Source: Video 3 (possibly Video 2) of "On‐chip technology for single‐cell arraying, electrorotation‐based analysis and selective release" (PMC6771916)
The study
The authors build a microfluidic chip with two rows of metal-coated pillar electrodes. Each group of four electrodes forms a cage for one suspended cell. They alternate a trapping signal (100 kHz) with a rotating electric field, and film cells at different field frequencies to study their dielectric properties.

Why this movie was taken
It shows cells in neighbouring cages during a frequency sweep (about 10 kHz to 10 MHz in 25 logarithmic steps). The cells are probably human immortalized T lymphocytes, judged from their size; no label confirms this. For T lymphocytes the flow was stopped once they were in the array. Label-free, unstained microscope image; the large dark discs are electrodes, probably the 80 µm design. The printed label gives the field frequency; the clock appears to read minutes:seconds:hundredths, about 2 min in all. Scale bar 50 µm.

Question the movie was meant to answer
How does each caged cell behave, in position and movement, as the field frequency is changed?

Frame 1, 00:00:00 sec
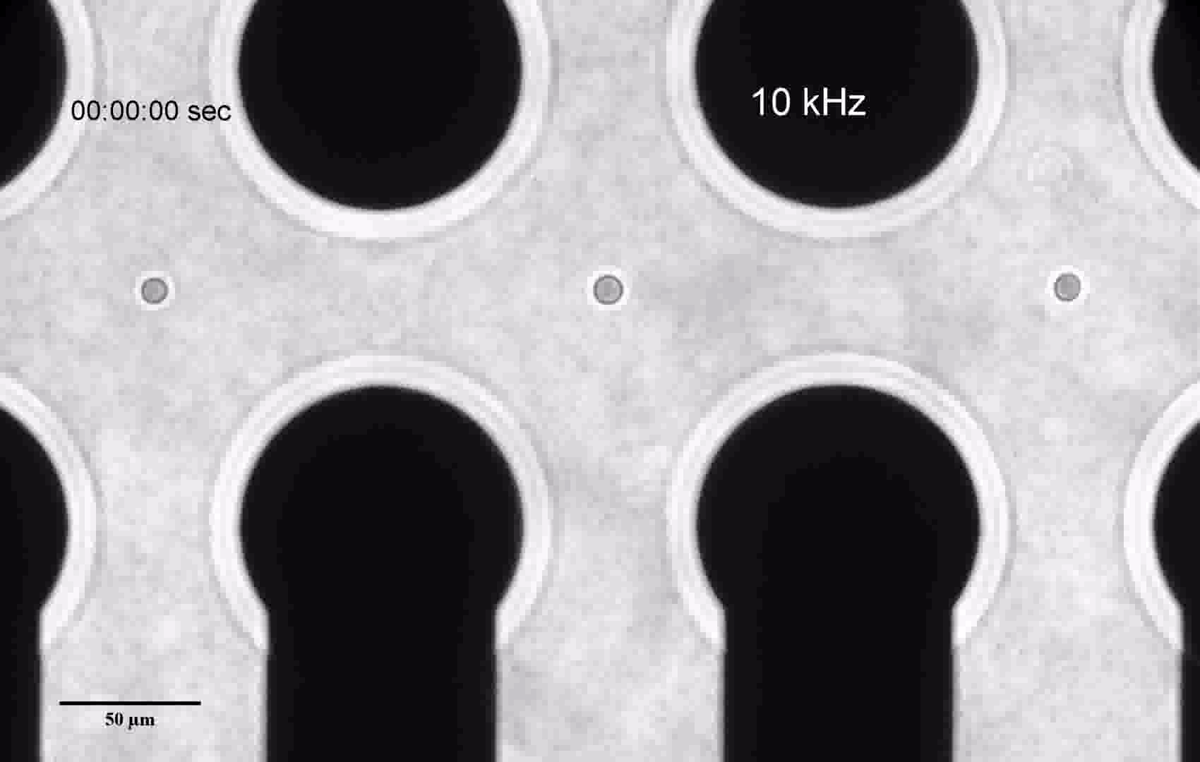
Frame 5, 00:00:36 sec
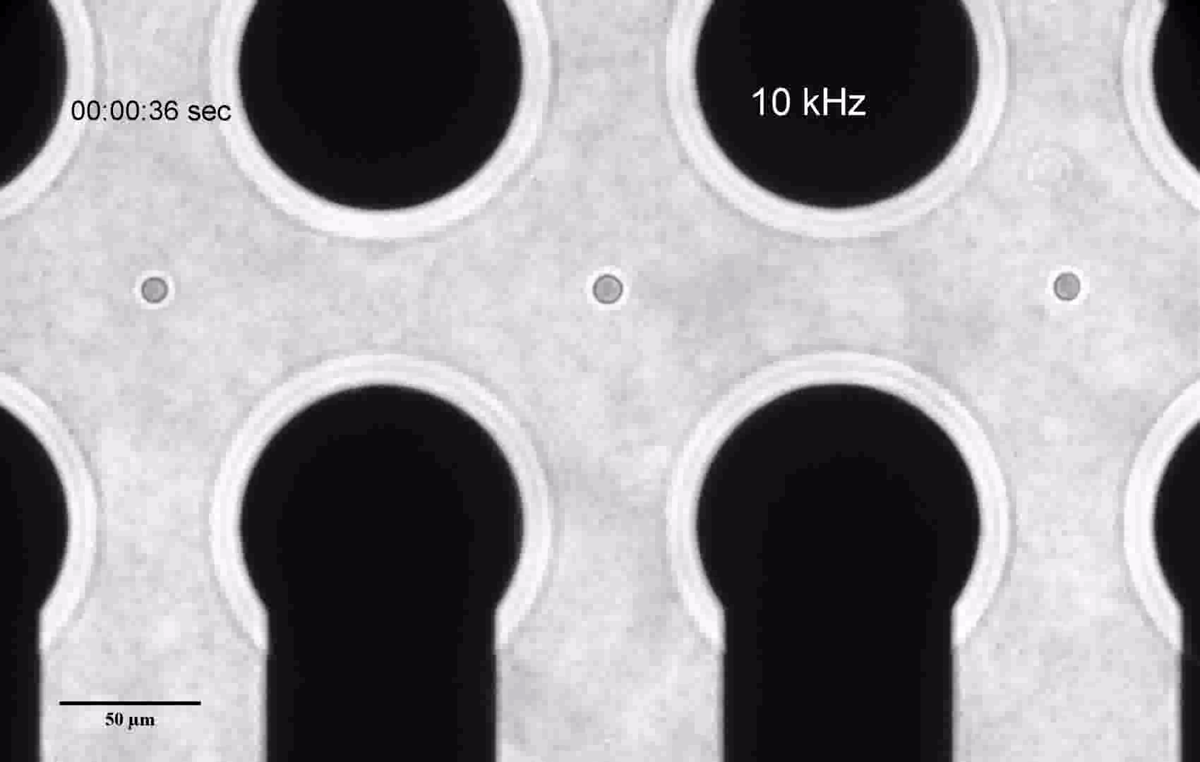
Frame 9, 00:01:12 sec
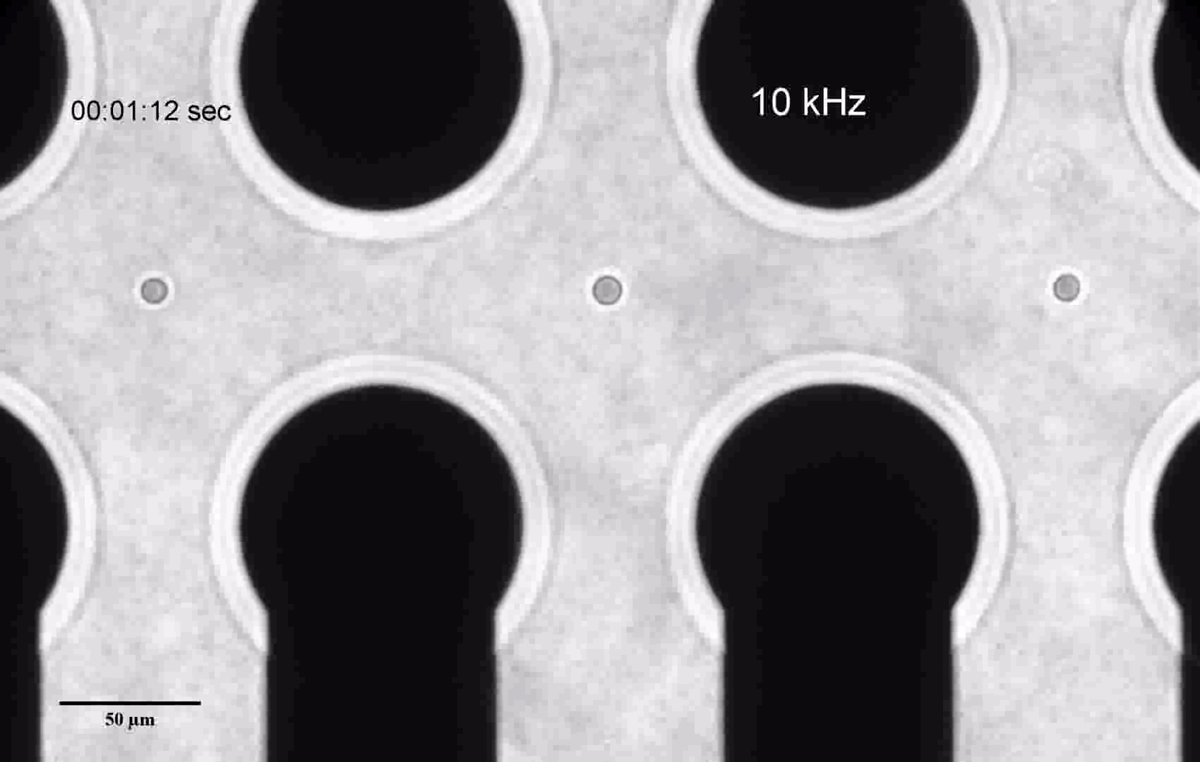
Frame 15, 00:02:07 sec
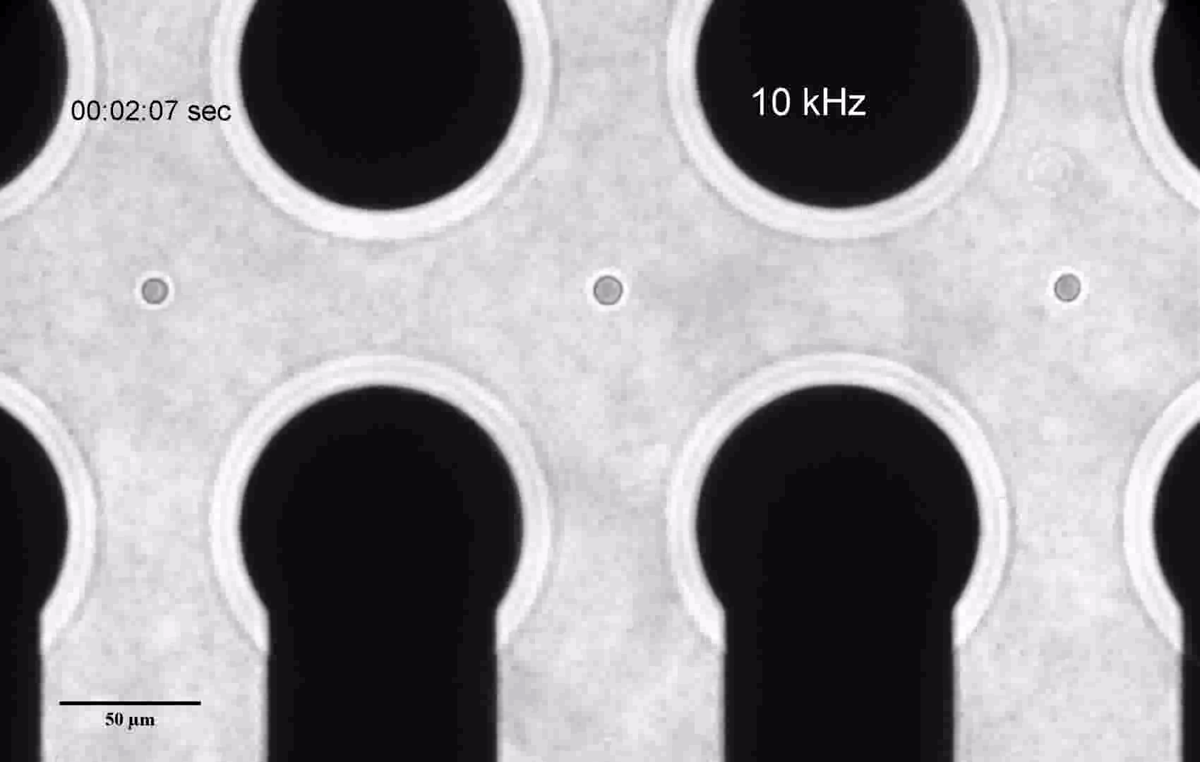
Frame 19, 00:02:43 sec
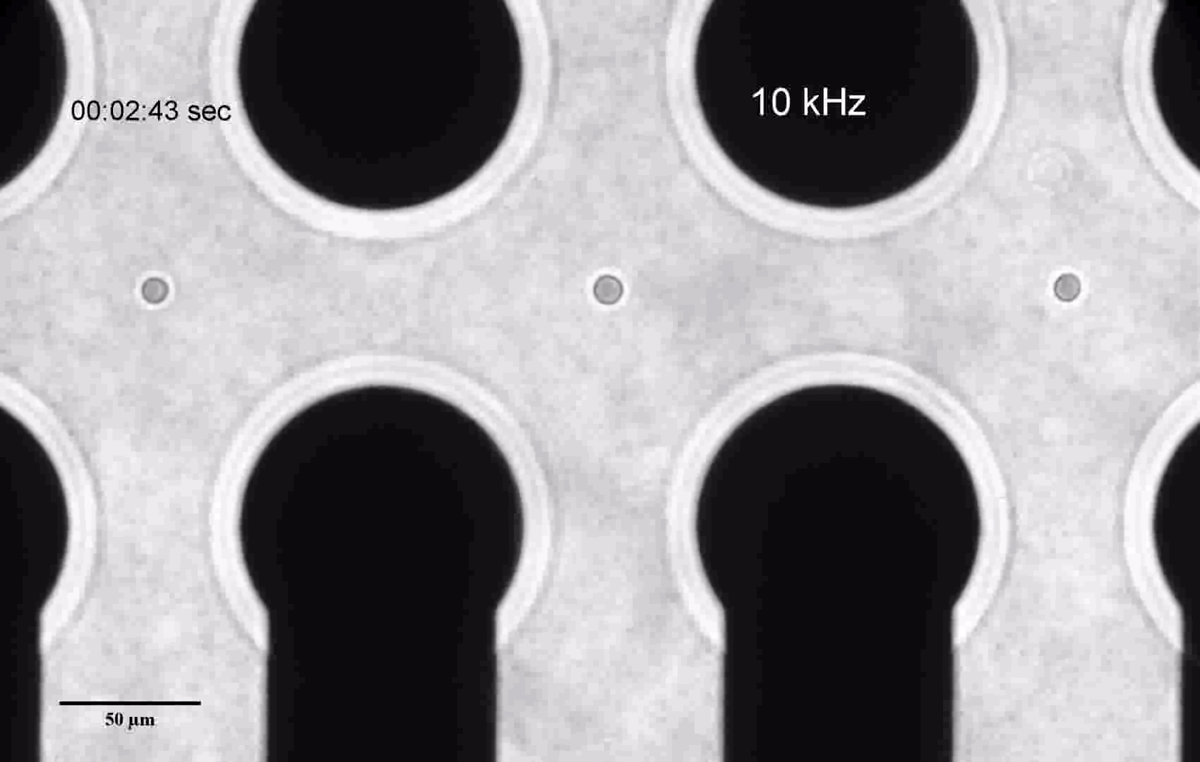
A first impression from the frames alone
The film fits 23 equal 34-frame segments, so every cell jump may sit on a clip boundary. Seen: the contact sheets show 23 labels (10 kHz to 10.79 MHz), not 25. The file has 782 frames, which is exactly 23 x 34. All sampled frames fit label changes every 34 frames, for example 2914 kHz at 647 and 669, 786 kHz at 545 and 558, and the kymograph changes near 307, 579 and 749. The notes place every cell jump on a label change. Inference: the movie was probably assembled from equal clips, with unfilmed time between them and a clock added afterwards. The jumps would then be displacements built up during a hidden trapping interval, and speeds of 'several micrometres per second within 0.3 s' would not be valid. Slow trapping, flow or diffusion in the gap could all contribute, so the earlier rejection of diffusion weakens.

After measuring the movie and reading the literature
Cell jumps sit on joins between short clips
This film of three caged cells is 23 short recordings joined end to end, with unfilmed time between at least most of them, so the sudden cell jumps at frequency changes are real shifts in position, but their speed cannot be read from the film.

What cannot be tested comes first: no camera timestamps exist here, the length of the gaps is unknown, and flow and signals during them were not recorded.

The three caged cells seem to leap when the printed frequency changes. The first reader suspected joins between clips, and that is right. All 22 label changes lie on a 34-frame grid. With electrode motion removed, no within-clip step exceeds 0.52 um; steps at joins reach 3.5 um. At least one cell exceeds its own within-clip maximum at 22 of 22 joins, but all three do so at only 9. So jumps sit on joins, but not every cell jumps at every join.

The strongest test does not use the cells. The fixed electrodes tremble by about 0.1 um. The tremble keeps its phase within 22 degrees in all 23 clips, and breaks by more at 19 of 22 joins. The other three joins do not show a break. In the HeLa/M17 movie it breaks at 20 of 24 joins in x and 16 of 24 in y. The T-cell film also goes from 137 to 212 kHz, while the spectrum of the same cells has two points between. The clock advances a fixed amount per frame, so it hides the gaps. Cells show no measurable relaxation after a join.

Speeds taken across a join are therefore not valid. The paper (PMC6771916) nearly says so: video was taken for 3 s at each frequency. Whether a clip really lasts 3.1 or 5.2 s I could not settle; rotation measurements disagree with each other and do not favour the 3 s reading.

The reader's further inference, that diffusion gains ground, is not supported as the main cause. Along the channel the three cells move together (r 0.77-0.83 over 22 joins), and so do the two in the other movie (r 0.61). Independent diffusion would not do that, though it may add to the unshared part. Stage movement is excluded. Residual flow during the gaps is my preferred cause, at about even odds; it is inferred only. The trapping signal and frequency-dependent forces remain open, and y position does correlate with log frequency (0.6), which cannot be separated from time.

One side result: crosswise shifts alternate in sign between the three neighbouring cages over the first 16 joins. It is post hoc, absent within clips, and not repeated in the other movie.

Verdict: a sound caution about an assembled film, with little biology in it.

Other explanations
1. Continuous recording with a fast response to switching: 0.02. Against: phase breaks at 19 of 22 joins, two absent frequencies, no relaxation. For: 3 of 22 joins show no phase break.
2. Independent diffusion in the gap as main cause: 0.03. Against: shared y jumps (three cells here; two in s004, r 0.61, p 0.001, or 0.88 without one 7.4 um M17 step). For: size alone does not exclude it (D about 0.05 um2/s for a cell about 9 um wide, established physics), and it may supply the unshared part.
3. Stage or camera shift: below 0.01; electrodes move at most 0.23 um.
4. Trapping signal in the gap: 0.25. The paper alternates DEP and ROT but does not give timing. Simple recentring would make clip starts tighter than ends; they are equal (cell 1 y 1.18 and 1.15 um). Not excluded as a contributor.
5. Frequency-dependent electrokinetic or fluid motion from the rotating field: 0.15. For: alternating x signs and the correlation with log frequency. Against: s004 does not show the x pattern, and positions hold within clips.
6. Codec artefact: below 0.01; refresh is near multiples of 250, not 34.

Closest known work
Nearest: PMC6771916 (source, opened): same experiment; already says 3 s of video per frequency. What is left is only that this film hides the gaps under a frame-counting clock, omits two frequencies, and shows shared displacements at joins. PMC7143223 (opened, passages): dual-frequency electrorotation; weak trap near the centre and a circulating travelling-wave force; planar single chamber, no clip joins. PMC6752768 (opened, one passage): electrorotation videos with summed signals analysed in ImageJ; that passage reports no jumps. PMC6051373 and PMC8433418: not opened, seen in search only.

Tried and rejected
First label detectors used a wrong crop and failed (and 20 for s004); fixed in a check. Background noise differences were dominated by codec refresh. Rotation as an independent time base went partly against the 3 s reading: T-cell fits mostly failed for cells 1 and 2, while cell 3 gave 5.3-6.9 deg/frame at 212-400 kHz, implying roughly 7-8 frames/s against Supplementary Fig 8. In s004, HeLa suggests about 10 frames/s at low frequency and fewer at high frequency, M17 about 14, not 24. M17 also had one outlying fit at 150 kHz. The clock allows 3.09 or about 5.15 s per clip here, 3.03 or 5.05 s in s004. True frame rate unresolved. Gap length cannot be recovered from the aliased vibration phase.

